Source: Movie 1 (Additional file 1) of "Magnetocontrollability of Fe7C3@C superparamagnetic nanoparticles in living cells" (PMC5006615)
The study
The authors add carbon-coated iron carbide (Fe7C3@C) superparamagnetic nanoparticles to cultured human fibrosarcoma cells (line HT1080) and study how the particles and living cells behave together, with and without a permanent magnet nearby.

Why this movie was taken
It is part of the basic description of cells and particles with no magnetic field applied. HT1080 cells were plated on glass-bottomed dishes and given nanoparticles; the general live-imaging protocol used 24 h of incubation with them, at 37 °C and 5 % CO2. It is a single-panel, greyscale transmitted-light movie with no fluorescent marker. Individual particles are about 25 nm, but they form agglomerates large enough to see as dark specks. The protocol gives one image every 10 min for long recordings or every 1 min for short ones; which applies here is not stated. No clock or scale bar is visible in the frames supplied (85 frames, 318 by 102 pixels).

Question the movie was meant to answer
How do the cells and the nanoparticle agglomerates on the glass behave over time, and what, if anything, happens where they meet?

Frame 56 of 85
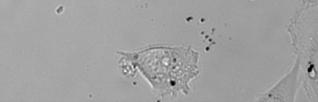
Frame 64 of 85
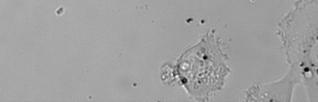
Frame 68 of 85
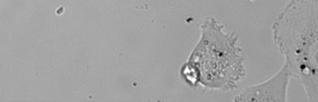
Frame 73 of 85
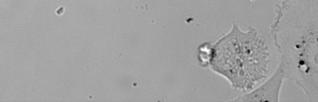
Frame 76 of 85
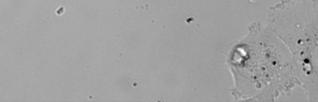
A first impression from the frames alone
Agglomerates move around the edge of a clear vesicle, first turning together and then closing up independently. The main clump lies above or upper left of the vesicle at frames 64-70, above it at 75-77, upper right at 80 and to its right at 85. The smaller clump goes from the right side at 70 to the bottom at 75. Both therefore turn the same way at first, as a unit would. The main one then continues around while the smaller stays below, until they meet by frame 85. Because the bright partner's direction changes relative to the clump, it is not just a fixed optical halo. This suggests clumps held at or inside the limiting membrane of a large fluid compartment, such as a swollen endosome, lysosome or macropinosome. Dark cargo confined to the rim of a clear lumen is not explained by the background.

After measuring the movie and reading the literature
Particle clumps stay beside a clear vacuole
In one living cancer cell, a dark clump of iron-carbide particles stayed beside one clear vacuole for about five hours while its side of the vacuole changed, and the paper's electron microscopy shows a similar arrangement in a fixed cell, without comment.

What is missing comes first: no membrane or fluid marker, no depth, and no chance-contact test, so why the clump stays by the vacuole is untested. The moving case is one vacuole in one cell in one movie.

Fibrosarcoma cells that swallow carbon-coated iron particles end up with dark clumps near the nucleus. The first reader noticed that, in the right-hand cell, the largest clump sits at the edge of a clear vesicle and moves round it with a smaller partner.

The pairing is real. In 30 of 30 frames (56-85) a bright body lies beside the main clump, centres 5.3 +/- 0.6 pixels apart. The clump's bearing reaches 139 degrees by frame 70, then swings back through 91 (frame 79) to 334 (frame 85). At ten minutes per frame, inferred from Fig. 1, that is about five hours. Settled clumps on glass show smaller bright patches, mostly on one side, though sizes and brightness overlap at the extremes; the turning side is the better evidence against a halo. The line to a distant clump changes by only about 10 degrees over frames 70-85, so the cell did not turn.

"Turning together" fails. Over frames 68-75 the main clump moves 24 degrees and the small one 82, with weakly correlated steps. They approach unevenly and meet only in frame 85.

An opaque clump as large as the bright area looks like a rim whether inside, outside, above or below. I favour a vacuole beside separate particle-bearing bodies (55%); one shared compartment remains possible (30%). Clear vesicles are plentiful away from clumps.

Movement round a vacuole repeats in none of four other movies opened. Contact by eye appears in two: a chain in Movie 5, whose tracked distances (10-13 pixels) do not show close contact, and a single frame in Movie 2, where the vesicle outlasts the clump. Movie 4 mostly lacks it.

The text I read does not discuss these vacuoles. Yet its electron microscopy, Fig. 5g, shows two dark clumps at the rim of a clear vacuole. The static arrangement is thus already printed; only the movement is left as new, and docking of endocytic bodies to larger compartments is known.

This is probably an ordinary case of neighbouring compartments. It would matter only if a membrane marker showed that clumps called free are really held by a vacuole wall. Rab5, the paper's only endosome marker, cannot rule out late endosomes (inference).

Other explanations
1. Clumps inside the same compartment, against its wall (part of the first reader's view). About 30%. FOR: constant radius, vesicle stretched between clumps at 75-78, final meeting. AGAINST: little that is decisive. Clump (13-21 dark px over frames 63-85) is about as large as the bright area and hides what it covers, so inside and outside look alike. The paper finds large clumps mostly Rab5-negative and mostly free in cytoplasm, but Rab5 does not exclude late endosomes or lysosomes.
2. Overlap at different heights. About 10%. FOR: single plane. AGAINST: 30 of 30 frames while the cell moves.
3. Optical halo or refraction of the clump. About 5%. AGAINST: glass control, turning bright side; in Movie 2 a bright body outlives its clump. FOR: a weaker bright flank on a second intracellular clump points partly the same way (resultant 0.51, 19 frames), so shared optics cannot be dismissed.
4. Whole-cell rotation. Excluded as main cause for frames 67-85; not measured for 56-66.

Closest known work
Nearest: PMC5006615 (opened), the source. Fig. 5g prints a similar arrangement as a fixed image. What is left as new is only the movement over time, in one vacuole.
PMC13143211 (opened, passages): Dictyostelium; endocytic vesicles cluster round, dock and fuse with phagosomes and macropinosomes. Same: endocytic bodies held against a large compartment. Differs: seconds to minutes, small labelled vesicles, no nanoparticle clumps.
PMC4485068 (opened, passages): nanodiamonds and silica often in the vicinity of a partially ruptured vesicle. Same: particles at a vesicle. Differs: fixed cells; here the vesicle stays bright.
PMC6364403 (opened, passages): related Fe@C study; particles in endosomes that fuse with lysosomes, later mainly in cytoplasm; no clear vacuole in the passages found.
PMC4973667 and PMC8186482 (not opened, abstracts only): maturing macropinosomes; tethered late endocytic organelles.

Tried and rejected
Fixed halo: rejected by turning bright side against glass control, though patch size and brightness overlap at the extremes. Whole-cell rotation: rejected for frames 67-85. Rigid co-rotation of the clumps: not supported. Particles needed to make clear vesicles: not supported. Splices or repeats: frame differences 2.9-4.6 after frame 55, none zero. Saturation: at most 16 saturated pixels per frame in 54-85.
Not run: chance-contact null (too few objects), cell-rotation control for frames 56-66, Movie 6.
Limits: the mask misses part of the vesicle and cannot see under the clump, which favours a "rim" look; the 13 px search caps the distance. Angular error of 6-10 deg is an estimate. In Movie 5 the tracker followed the brightest spot, a different one at frame 11.

